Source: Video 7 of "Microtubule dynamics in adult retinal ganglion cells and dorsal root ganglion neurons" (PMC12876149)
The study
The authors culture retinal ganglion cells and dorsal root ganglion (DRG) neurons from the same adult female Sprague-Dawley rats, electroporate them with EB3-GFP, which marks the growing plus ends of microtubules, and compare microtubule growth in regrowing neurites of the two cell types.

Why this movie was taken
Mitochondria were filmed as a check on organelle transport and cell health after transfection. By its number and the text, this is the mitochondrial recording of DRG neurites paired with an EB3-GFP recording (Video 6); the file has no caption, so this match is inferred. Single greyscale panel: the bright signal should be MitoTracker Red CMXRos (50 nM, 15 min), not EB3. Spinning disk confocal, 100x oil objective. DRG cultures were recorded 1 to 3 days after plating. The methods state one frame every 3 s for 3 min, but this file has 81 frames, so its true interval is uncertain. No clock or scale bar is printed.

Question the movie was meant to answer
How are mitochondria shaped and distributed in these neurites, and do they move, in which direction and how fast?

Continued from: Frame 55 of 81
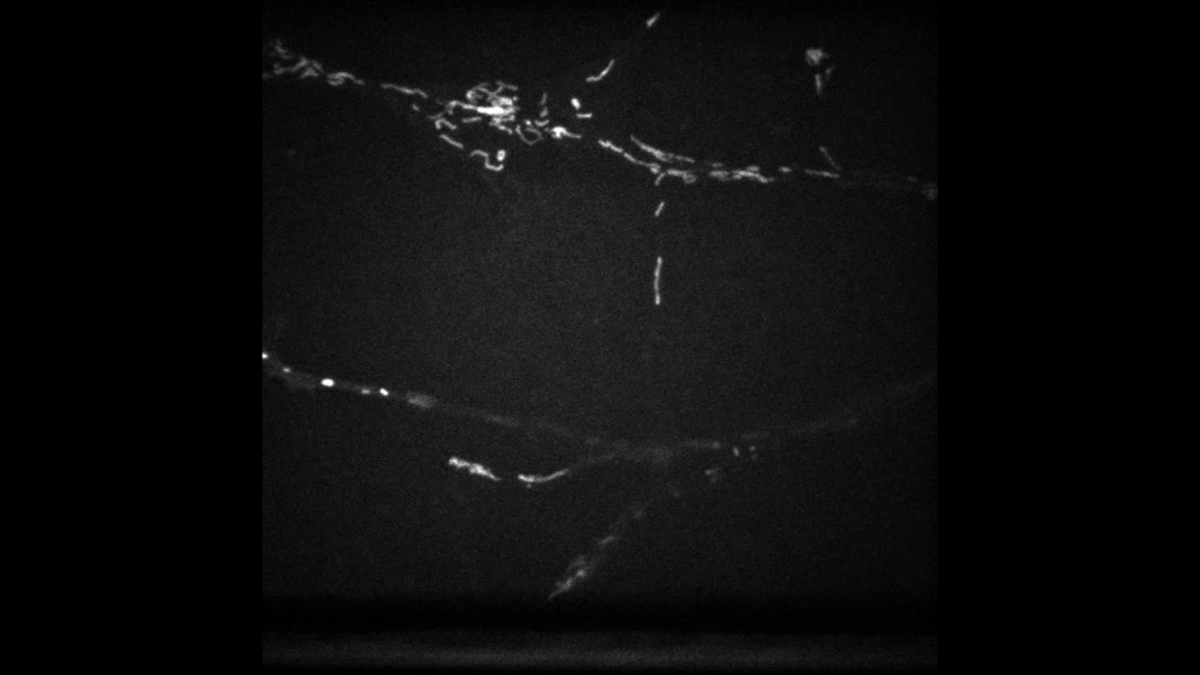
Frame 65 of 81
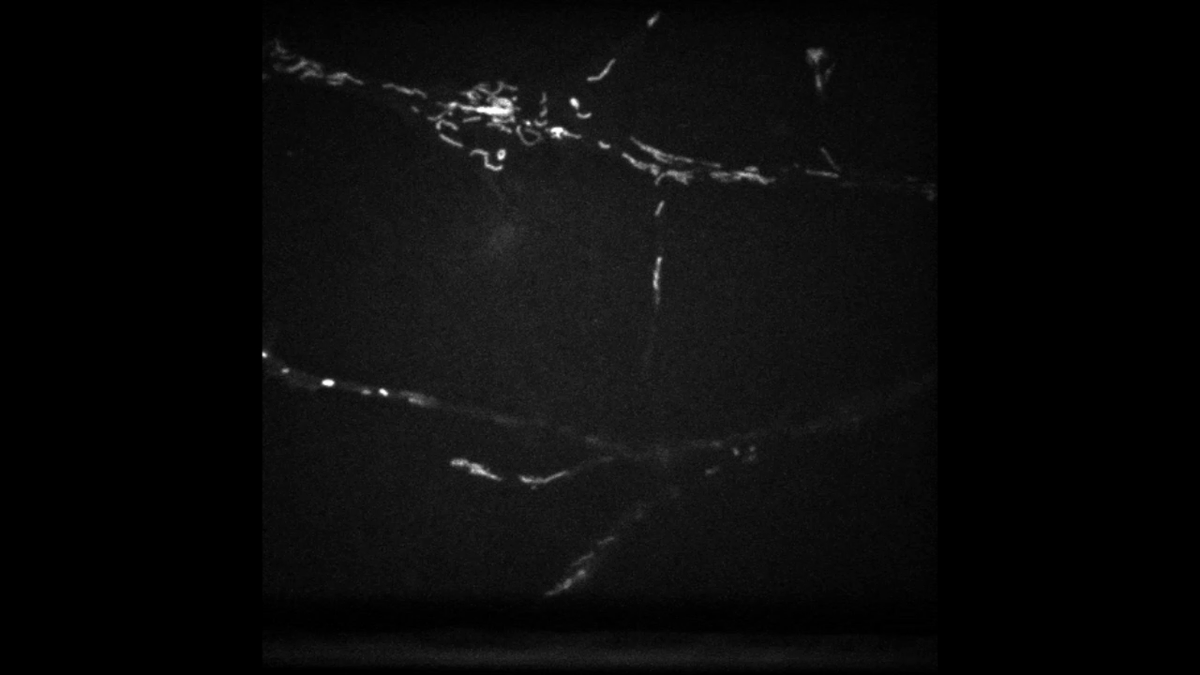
The mobile mitochondrion finishes passing its anchored neighbour and travels on to the side-branch junction. A gap reopens early between the two, the short rod stays at its original place, and the elongated piece slides farther from the crowded region until it lies against the threads at the junction. This favours passing on a nearby microtubule over lasting fusion or being carried along, although a brief exchange of contents in contact cannot be excluded. Its run then seems to slow, perhaps from crowding or docking at the branch point, where overlap hides whether it fuses.

Meanwhile, single mitochondria begin to lose signal abruptly. A compact one in the main neurite beyond the junction fades almost completely within about three frame intervals, near frame 58, without moving. In the side branch, the small outer mitochondrion dims sharply at frame 63, while the long rod touching it does not; so the two had not become one uniform compartment. At the same moment the shaft toward the tip becomes faintly brighter for a few frames. Depolarisation with release of unbound dye into the shaft would produce this sequence. EB3 signal in both places stays steady in the paired recording, which argues against a focus change of the neurite, although an organelle could still tilt. A thin mitochondrial tubule drawn toward the tip is less likely.

The outer curl and the lower neurite's small bright mitochondrion stay held.

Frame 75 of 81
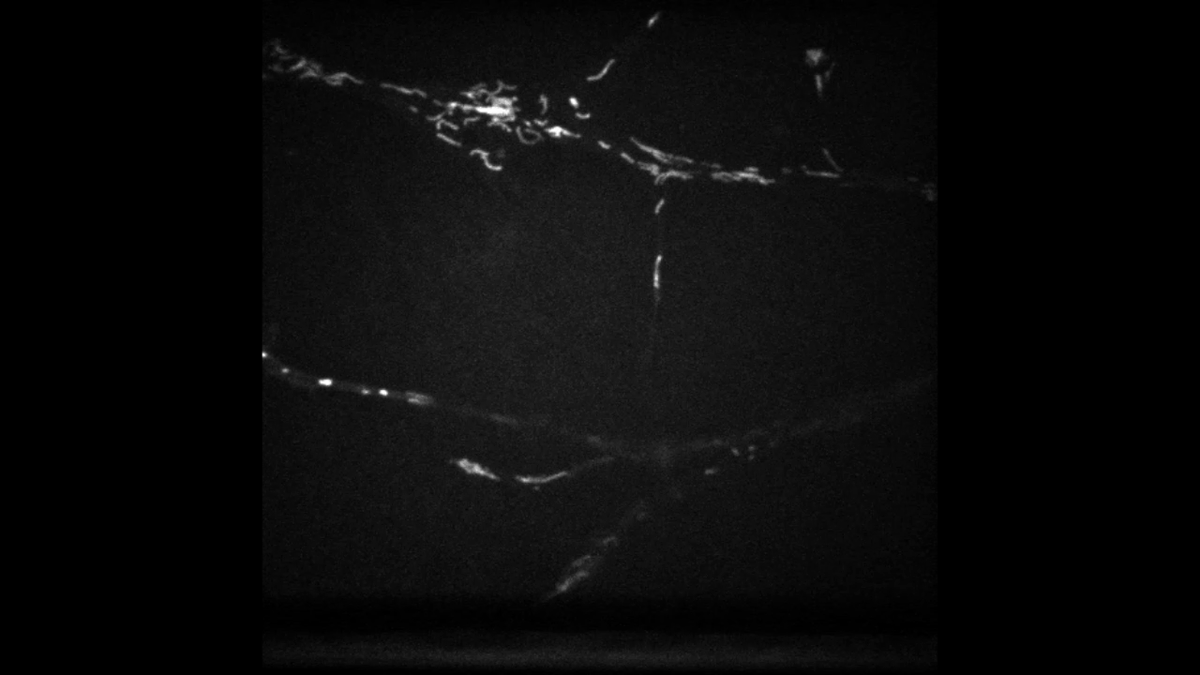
Another mitochondrion abruptly loses its signal. A compact ring beside the outer curl, on the side away from the neurite, is bright until frame 68 and within a single frame interval is reduced to a faint patch in the same place, with no bright fragment nearby. The neighbouring curl stays sharp and still, and EB3 signal around it changes little in the paired recording, so neither culture movement nor general focus drift explains it. The ring may have depolarised and lost unbound dye, perhaps after light damage or permeability transition; a local tilt out of the focal plane remains possible. MitoTracker Red CMXRos is partly fixed in place by thiols, so dimming alone cannot prove depolarisation. It could also explain why a patch remains.

At the side-branch junction, a short piece separates at about frame 72 from the end of the long thread nearest the crowded region, where the mobile rod had come to rest. Fission or the sliding apart of overlapping neighbours would fit.

In the side branch, the remnant of the outer mitochondrion dims further and the faint signal in the shaft weakens rather than advancing toward the tip, in keeping with released dye spreading and against a tubule being drawn out. The long rod beside it stays bright and nearly in place.

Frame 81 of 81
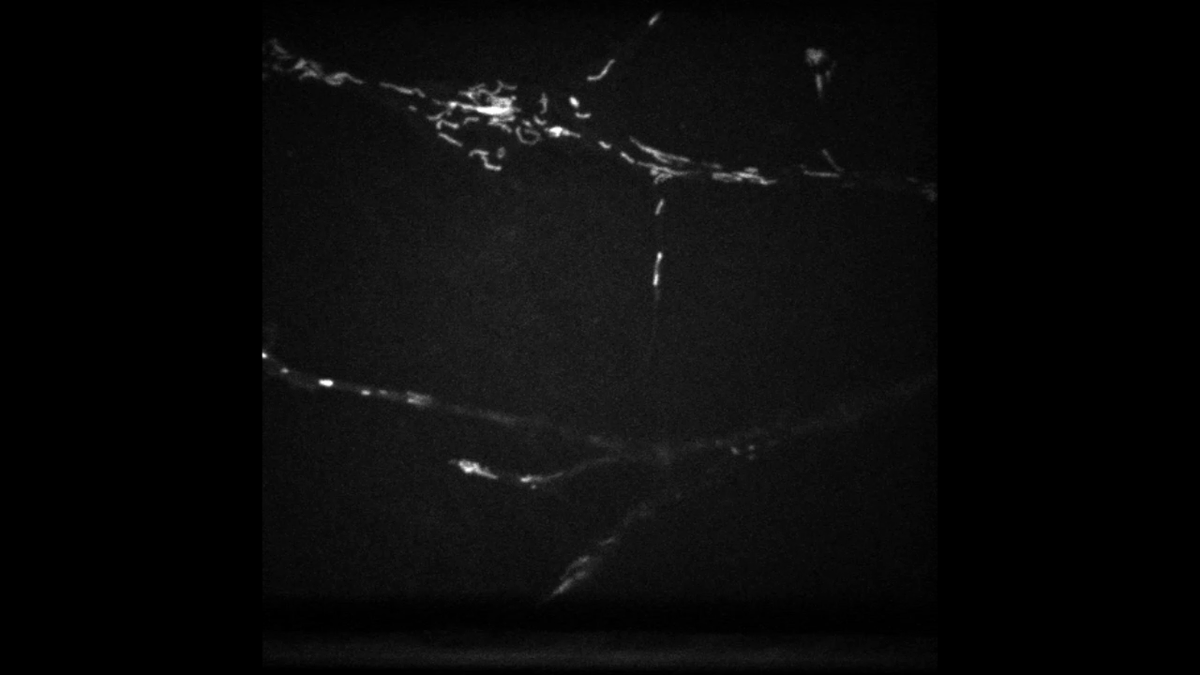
Individual mitochondria go on losing signal abruptly while transport stays nearly still. In the lower neurite, the small bright mitochondrion loses more than half of its signal within about two frame intervals without moving, while its brighter neighbour does not. Near frame 80, much of a long mitochondrion in the curved process of the lower fork fades, leaving a short bright segment, and a short mitochondrion near the fork point disappears at the same time. EB3 signal at all three sites is nearly unchanged in the paired recording, so focus change of the neurites is unlikely. Sudden depolarisation with release of unbound dye would fit, probably promoted by illumination, since CMXRos photosensitises mitochondria [PMC6009383]; tilting of single organelles remains possible.

Beside the outer curl, the faint patch resolves again into a small, dim ring. The organelle therefore kept its shape, and tilting or a reversible depolarisation with partial recovery is likelier than rupture.

At the side-branch junction the threads close up beside each other, but most mitochondria in the main neurite and side branch hold position. Overall, the recording shows anchored, mostly elongated mitochondria with occasional runs in both directions, more of them inward by the comet direction; absolute speeds remain undetermined.

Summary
Mitochondria in these regrown DRG neurites are mostly anchored, while a few are moved along them in both directions, probably by kinesin and dynein on microtubules. Times are frame numbers (nominally 3 s each, unverified). At frame 1, elongated mitochondria lie along the neurites, except where they crowd, curl and form a ring. The culture shifts as a whole at frame 14 and moves only partly back. Between frames 1 and 35, crowded mitochondria bend and turn, and a rod beyond the side-branch junction moves away from the cluster in three bouts, near frames 5–9, 17–20 and 26–34. From frame 25 to 45 a small mitochondrion travels toward the cluster. Between frames 37 and 65 another rod leaves the cluster, overlaps an anchored neighbour near frame 52, passes it and reaches the side-branch junction. At frames 40–48 a mitochondrion in the lower fork runs away from a free tip. In the side branch, the long rod and its outer neighbour approach from the start and touch by frame 48. From frame 58 to 81 runs become rare and single mitochondria lose signal abruptly, perhaps through light-induced depolarisation.

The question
The movie answers most of it. Shape and distribution are clear where neurites are in focus: mostly rods and threads, crowded in one swelling of the main neurite and sparse in its thin side branch (frame 1, largely retained at 81). Mitochondria do move, in both directions and beside stationary neighbours that exclude stage drift; most others stay held or make local moves. No soma is visible, but the paired EB3-GFP recording of the same field (Video 6) gives a direction. Most comets grow along the main neurite from the side-branch junction toward and past the crowded region, and toward the tips of the side branch and lower fork. If these are plus-end-out axons, the run toward the cluster is outward, and the runs away from it and from the fork tip are inward. Absolute speeds cannot be given without a scale bar or sure timing. Relative to EB3 comets, the rod of frames 37–65 moves about one and a half times as fast, and the fork runner three to four times. Continued transport suggests working neurites after transfection, but without an untransfected control it cannot show normal health.

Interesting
1. Mitochondria bend and turn across the neurite in the crowded region (frames 11–35), whereas narrow stretches keep them aligned. The paired recording shows a flattened swelling here with splayed and looping microtubules, so they may simply follow these tracks. The match is fairly certain, the cause a guess. Following single mitochondria along single EB3 tracks, with and without microtubule or actin inhibitors, would test it.

2. Single mitochondria lose signal abruptly beside unchanged neighbours (frames 58–81), one ring within a single frame interval, and that ring partly returns. EB3 signal at the same sites stays nearly steady, which argues against focus change of the neurite. Individual depolarisation is likely, tilt of single organelles possible. Confidence is moderate. TMRM with a potential-independent matrix marker, z-stacks and varied light doses would separate these.

3. In the side branch, a small outer mitochondrion creeps toward the branch base and touches the long rod by frame 48, yet at frame 63 it alone dims while the shaft toward the tip brightens briefly. They probably touched without sharing one electrically continuous compartment, and released dye spread into the shaft. Confidence is moderate. Matrix photoactivatable GFP would show whether contents mix, and a potential dye whether depolarisation stops at the contact.

